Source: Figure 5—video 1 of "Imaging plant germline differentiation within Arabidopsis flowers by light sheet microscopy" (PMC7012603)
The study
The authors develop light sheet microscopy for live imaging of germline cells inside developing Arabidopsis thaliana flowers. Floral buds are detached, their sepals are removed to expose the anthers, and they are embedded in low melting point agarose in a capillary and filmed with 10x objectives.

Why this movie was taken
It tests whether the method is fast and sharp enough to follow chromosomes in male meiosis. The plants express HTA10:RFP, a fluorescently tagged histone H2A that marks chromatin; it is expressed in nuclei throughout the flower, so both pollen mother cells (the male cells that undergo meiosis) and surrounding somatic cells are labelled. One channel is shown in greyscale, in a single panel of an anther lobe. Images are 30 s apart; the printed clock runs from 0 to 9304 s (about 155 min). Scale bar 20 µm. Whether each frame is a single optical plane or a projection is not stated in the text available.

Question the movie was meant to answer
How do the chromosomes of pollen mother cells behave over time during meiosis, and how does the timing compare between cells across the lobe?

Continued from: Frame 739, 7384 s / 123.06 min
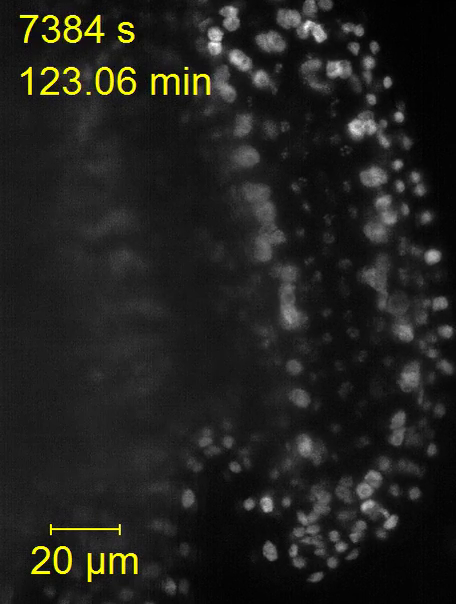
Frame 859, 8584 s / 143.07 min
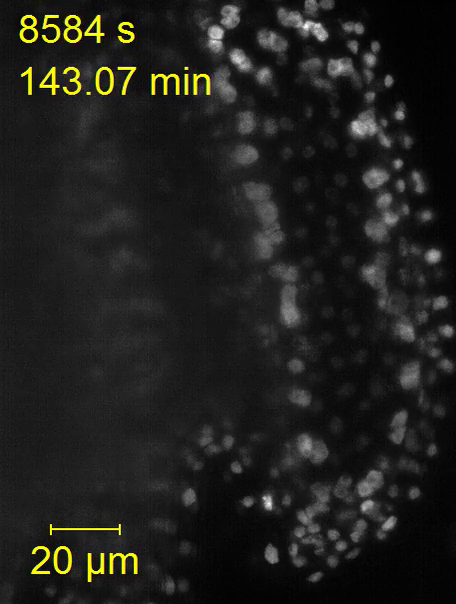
The pollen mother cells finish telophase II, and their chromatin relaxes into haploid interphase-like nuclei. The upper locule catches up: rings and specks present at 123 min draw into small compact sets by about 126.5–129.5 min, then become smooth, dim ovals by 133–136.5 min. The lower nuclei, already smooth, change little. By 143 min nuclei throughout the locule are rounded and about 4 µm wide, so the stage difference along the lobe is no longer visible. Nuclear envelopes have probably re-formed, allowing the nuclei to import protein and swell, though neither is labelled.

The nuclei sit fairly evenly spaced, as expected if microtubule arrays hold the four products apart before simultaneous cytokinesis, but I cannot group them reliably into fours or see walls.

Tapetal nuclei stay bright and broad. Near the lobe base, one somatic nucleus becomes brighter and more compact from about 139.5 min, possibly entering mitosis, but it shows no separating sets.

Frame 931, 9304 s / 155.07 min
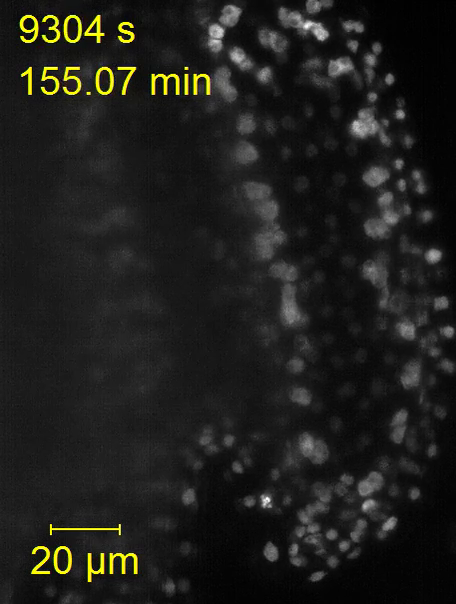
The haploid nuclei now rest in an interphase-like state, and none recondenses during these 12 minutes. Throughout the locule they stay dim, rounded and about 4 µm wide, keeping their spacing apart from slight drift, so chromosome segregation is over in the nuclei seen here. The early-to-late difference along the lobe, about 7–10 min in meiosis II, has no visible successor. In Arabidopsis, cytokinesis would now partition each four-nucleate cell into a tetrad of microspores, but unlabelled walls and membranes leave that untested. From the first abrupt condensation near 4 min to smooth nuclei everywhere by about 136 min, both divisions took just over two hours.

The somatic nucleus near the lobe base strengthens the case for mitosis. It is most compact and bright around 147–149 min, then resolves into a cluster of small bright bodies by 153–155 min, probably condensed chromosomes in prometaphase. It shows no two separating sets before the movie ends. Its neighbours stay smooth, so this cell divides on its own schedule, unlike the coordinated meiocytes.

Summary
Tapetum and anther wall enclose the pollen mother cells, which divide twice after one round of DNA replication. HTA10:RFP follows their chromatin through both divisions. From 4 to 6 min, five lower meiocytes condensed patchy chromatin into small bodies, probably bivalents leaving late prophase I. Cells further up followed by about 7–8.5 min, and perhaps 11.5–12 min at the top. Bivalents then shifted and reoriented for some 30 min, probably under spindle attachment and checkpoint control. Anaphase I parted the sets at about 36.5–47.5 min. Chromatin had relaxed into smooth interkinesis nuclei in most cells by 63 min and in the upper ones by 73 min. Recondensation ran from about 85 to 95 min, and sister chromatids separated at about 108.5–118.5 min. By 136 min the visible germline nuclei were smooth and probably haploid, and they stayed so to 155 min. Tapetal nuclei never condensed. Most of them ended a fifth to a half dimmer than at 12 min, so bleaching or focus probably adds to the germline's fading. Spindles, envelopes and walls were unlabelled.

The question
The movie answers this partly: clearly for the order of events, less so for individual chromosomes. Meiocytes condense (0 versus 5 and 13.5 min), separate homologues (43 min), decondense (63 min), recondense (103 min), separate sisters (113–123 min) and relax again (143–155 min). Neighbours are close in timing but not simultaneous. Lower cells lead upper ones by roughly 7–11 min at anaphase I, recondensation and anaphase II, though not in strict order: a mid-group cell condensed first, and the topmost cell began anaphase I before two just below it. The lag at first condensation, about 4 min between securely followed cells, is less certain higher up, because upper tapetal nuclei at 0 min give way to meiocytes by 13.5 min, so the imaged depth changed. Metaphase plates were rarely unambiguous, five bodies could not be counted reliably, and tetrads could not be grouped.

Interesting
1. The lower-to-upper lag survives both divisions and interkinesis. It could be an inherited age difference or a signal passing through cytoplasmic channels. In another wild-type lobe from the same study, each anaphase swept the visible cells within only about 4 min, so the size of the lag varies, while the time between the two anaphases was similar, about 74 min there and 69–73 min here. I am fairly sure of the lag, not its cause. Filming more lobes in 3D, and blocking channels or ablating a leading meiocyte, would test whether the later cells depend on it.

2. First condensation looks switch-like: in several cells, broad lobes started to break up within 30 s and were small bodies after about 1–2 min, while neighbours were unchanged. A rapid kinase rise or envelope breakdown could cause this. I am fairly sure of the change, since the tapetal nuclei did not show it, but not of the cause. An envelope marker and a kinase sensor, with fast z-stacks, would test it.

3. Meiosis I takes longer from condensation to anaphase, about 31–33 min in four cells and 39 min in an upper one, against 22–24 min in meiosis II, with bivalent groups repeatedly turning. Checkpoint-monitored correction of bivalent attachments could explain it. I am fairly sure of the intervals and unsure of the cause. Tubulin and centromere markers, in wild type and checkpoint mutants, would test it.

